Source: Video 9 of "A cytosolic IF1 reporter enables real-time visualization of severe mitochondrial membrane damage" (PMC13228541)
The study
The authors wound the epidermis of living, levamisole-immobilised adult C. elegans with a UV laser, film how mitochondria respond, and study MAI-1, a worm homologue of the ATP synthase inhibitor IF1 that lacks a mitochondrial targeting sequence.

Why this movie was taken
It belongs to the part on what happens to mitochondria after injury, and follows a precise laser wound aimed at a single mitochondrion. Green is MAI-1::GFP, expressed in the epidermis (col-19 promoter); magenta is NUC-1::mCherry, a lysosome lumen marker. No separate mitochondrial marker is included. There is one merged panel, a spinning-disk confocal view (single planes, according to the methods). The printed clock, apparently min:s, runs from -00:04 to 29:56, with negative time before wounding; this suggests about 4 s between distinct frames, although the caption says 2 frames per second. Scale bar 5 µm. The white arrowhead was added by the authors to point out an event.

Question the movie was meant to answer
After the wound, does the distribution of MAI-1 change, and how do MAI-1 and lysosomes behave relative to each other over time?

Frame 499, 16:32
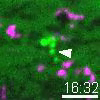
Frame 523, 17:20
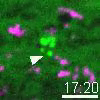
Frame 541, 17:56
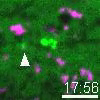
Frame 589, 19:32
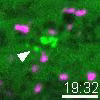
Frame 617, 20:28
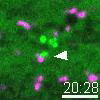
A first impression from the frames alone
The injured mitochondrion is dismantled piecemeal: sub-micron MAI-1-loaded beads leave and meet lysosomes while the large body is not taken up. Frames: a lysosome rests on the shoulder of the large lobed body for nearly eight minutes (about 09:36-17:15) without clear uptake. Two beads of about 0.6 µm then leave (16:32-16:48). One settles on a lysosome from 19:48 and partly overlaps NUC-1 from 23:24. A later bead leaves at 26:28, and a similar punctum merges into a distant lysosome by 29:24. Both overlaps involve small pieces; the larger spheres and the rod stay free of clear NUC-1. Inference: breaking into small pieces may be a precondition for lysosomal engagement, a piecemeal form of mitophagy. Limits: two events, one focal plane, and the second bead's identity is inferred across gaps.

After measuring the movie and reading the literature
Damaged mitochondrion breaks up; lysosomes take pieces
A laser-hit mitochondrion in worm skin sheds small pieces, one of which clearly ends up in or on a lysosome, but in the authors' companion movie a lysosome wraps most of a damaged body that has not yet split, so breaking up first is not always needed.

A laser-ruptured mitochondrion in worm epidermis fills with MAI-1, rounds into a lobed body and breaks apart. The first reader saw beads leave and meet lysosomes while the large body was ignored, and proposed that becoming small is a precondition for engagement. The decisive tests, many wounds with z-stacks and blocked fragmentation, cannot be run on these files, and the available counter-evidence is one body per movie.

The sequence is largely real. The body, about 2 µm across, touched NUC-1 signal in 97% of object-frames from 09:28 to 16:24 and never overlapped it substantially. Two beads left at 16:32. One docked near 20:00, and its centre moved from 0.87 to 0.21 µm from the lysosome's; green at that lysosome's centre had a median of +48, against -8 in 239 control lysosome-frames. A third bead left at 26:28, was lost for 20 s, and a punctum then jumped onto another lysosome but stayed an eccentric cap. So one of two overlaps is secure.

Size does not separate taken from free pieces. The docking bead was about 1.0 µm wide, like the free left sphere and no smaller than the right one became. Later overlap was confined to small objects (0 of 152 larger object-frames), but that class is mostly the one docked bead. Material also crosses the focal plane.

In Video 10 one body kept its size and two lobes while lysosomal membrane cover rose from 0 to about 0.8, well above displaced controls. In Video 8 LGG-1 covered one intact body by 9 minutes, before pieces left. So prior detachment is not always needed for engagement. Against my reading, the Video 10 wrapping began on one lobe and was not complete, and Fig. S5C shows clear rings on small round bodies, with larger ones ringed only at their tips. Engagement therefore looks local, and a preference for small parts remains open.

I infer that break-up and local engagement run in parallel, perhaps timed by autophagy coating. Mechanism is untested.

The source paper captions and plots this event (Fig. 8B). The nearest idea is in worm embryos, where bulky drp-1 paternal mitochondria are surrounded normally but cleared late. Wound fragmentation here is DRP-1 independent, so the suggested drp-1 test would be weak. Nothing clearly new remains beyond a possible speed advantage for small pieces.

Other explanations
1. Strict size gate (must be a detached small piece before any lysosome engages). For: Video 9 order. Against: Video 10, 1 of 1 body; Fig. S5C tips; docked bead as large as free spheres. Likelihood 0.07.
2. Soft size preference (small or rounded parts are taken more readily or completely). For: Video 9, 1 secure overlap on a detached piece; small rings in Fig. S5C; upper lobe first in Video 10. Against: no size-resolved counts; similar-sized spheres stay free. Likelihood 0.35; compatible with the best explanation.
3. Maturation gate: competence comes with time and autophagy coating, whatever the size. For: LGG-1 on the intact body at 6-9 min; Video 10 cover begins at about 28 min with unchanged size; the paper finds MAI-1 mitochondria distinct from lysosomes in the first hour of large wounds. Against: no autophagy marker in Videos 9 or 10. Likelihood 0.45; compatible.
4. Mobility: small pieces move and so meet more lysosomes. For: the third bead crossed several µm in seconds. Against: the first contact was lasting, with distance steadily falling. Likelihood 0.35 as a contributor.
5. Optical overlap without uptake: event 1 about 0.1 (0.21 µm, centre signal above controls); event 2 about 0.45.
6. Beads are MAI-1 deposits without mitochondrial membrane: not testable in Video 9; Fig. 8C shows TOMM-20, NUC-1 and MAI-1 together at 2 h. Likelihood 0.1.

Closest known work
Nearest for the event: PMC13228541 (source, opened): the same movie, reported as fragmentation and envelopment of fragments. Left as new: only the size requirement, which is not supported.
Nearest for the idea: PMC5025750 (passages opened): in C. elegans embryos bulky drp-1 paternal mitochondria are surrounded normally by autophagosomes, but elimination is delayed, suggested to be due to size. Same: size or fission affects worm mitochondrial clearance. Differs: embryo, genetic, no piece-by-piece lysosome imaging.
PMC7044169 (passages opened): wound-induced mitochondrial fragmentation in worm epidermis, DRP-1 independent and MIRO-1 dependent; no lysosomal uptake in the passages read.
PMC8589415 (review, passages opened): mitochondria fragmented then eliminated; large targets may be engulfed in several rounds, each covering a portion. It cites Yamashita 2016 (division concurrent with autophagosome formation), not available here.
PMC7616637 (passages opened): lysosomes remove inner-membrane pieces from mitochondria; organelle spared, cultured cells.
PMC11893173 (abstract only): piecemeal mitophagy of OXPHOS components.

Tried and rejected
Contact and overlap by size class against displaced NUC-1 masks: from 23:28 on, objects of 0.45-0.7 µm² overlapped in 73% of object-frames and those of 0.1-0.45 µm² in 68%, but objects above 0.7 µm² in 0 of 152. This is the measurement most in favour of the first reader; I did not use it as proof because the small class is dominated by one already docked bead and overlap itself shrinks visible green. Before docking (16:28-19:44), small objects (0.1-0.45 µm²) touched lysosomes in 0 of 32 and those of 0.45-0.7 µm² in 20% of 20, against 32% of 53 for the large class, so small pieces did not touch more often.
Integrated green as a mass budget: rejected, because of saturation and focal changes.
GFP loss inside the lysosome: green fell from about 4,100 to 1,000-1,600 by 25-26 min but was 2,400-2,650 at 28-29.7 min, so lasting loss is not shown here.
My first draft said Fig. S5C shows large bodies being encircled; enlarging it showed mostly small round bodies and tips, so that was corrected. I also first wrote that Video 10 shows the whole body wrapped; cover peaks near 0.8 in one plane.

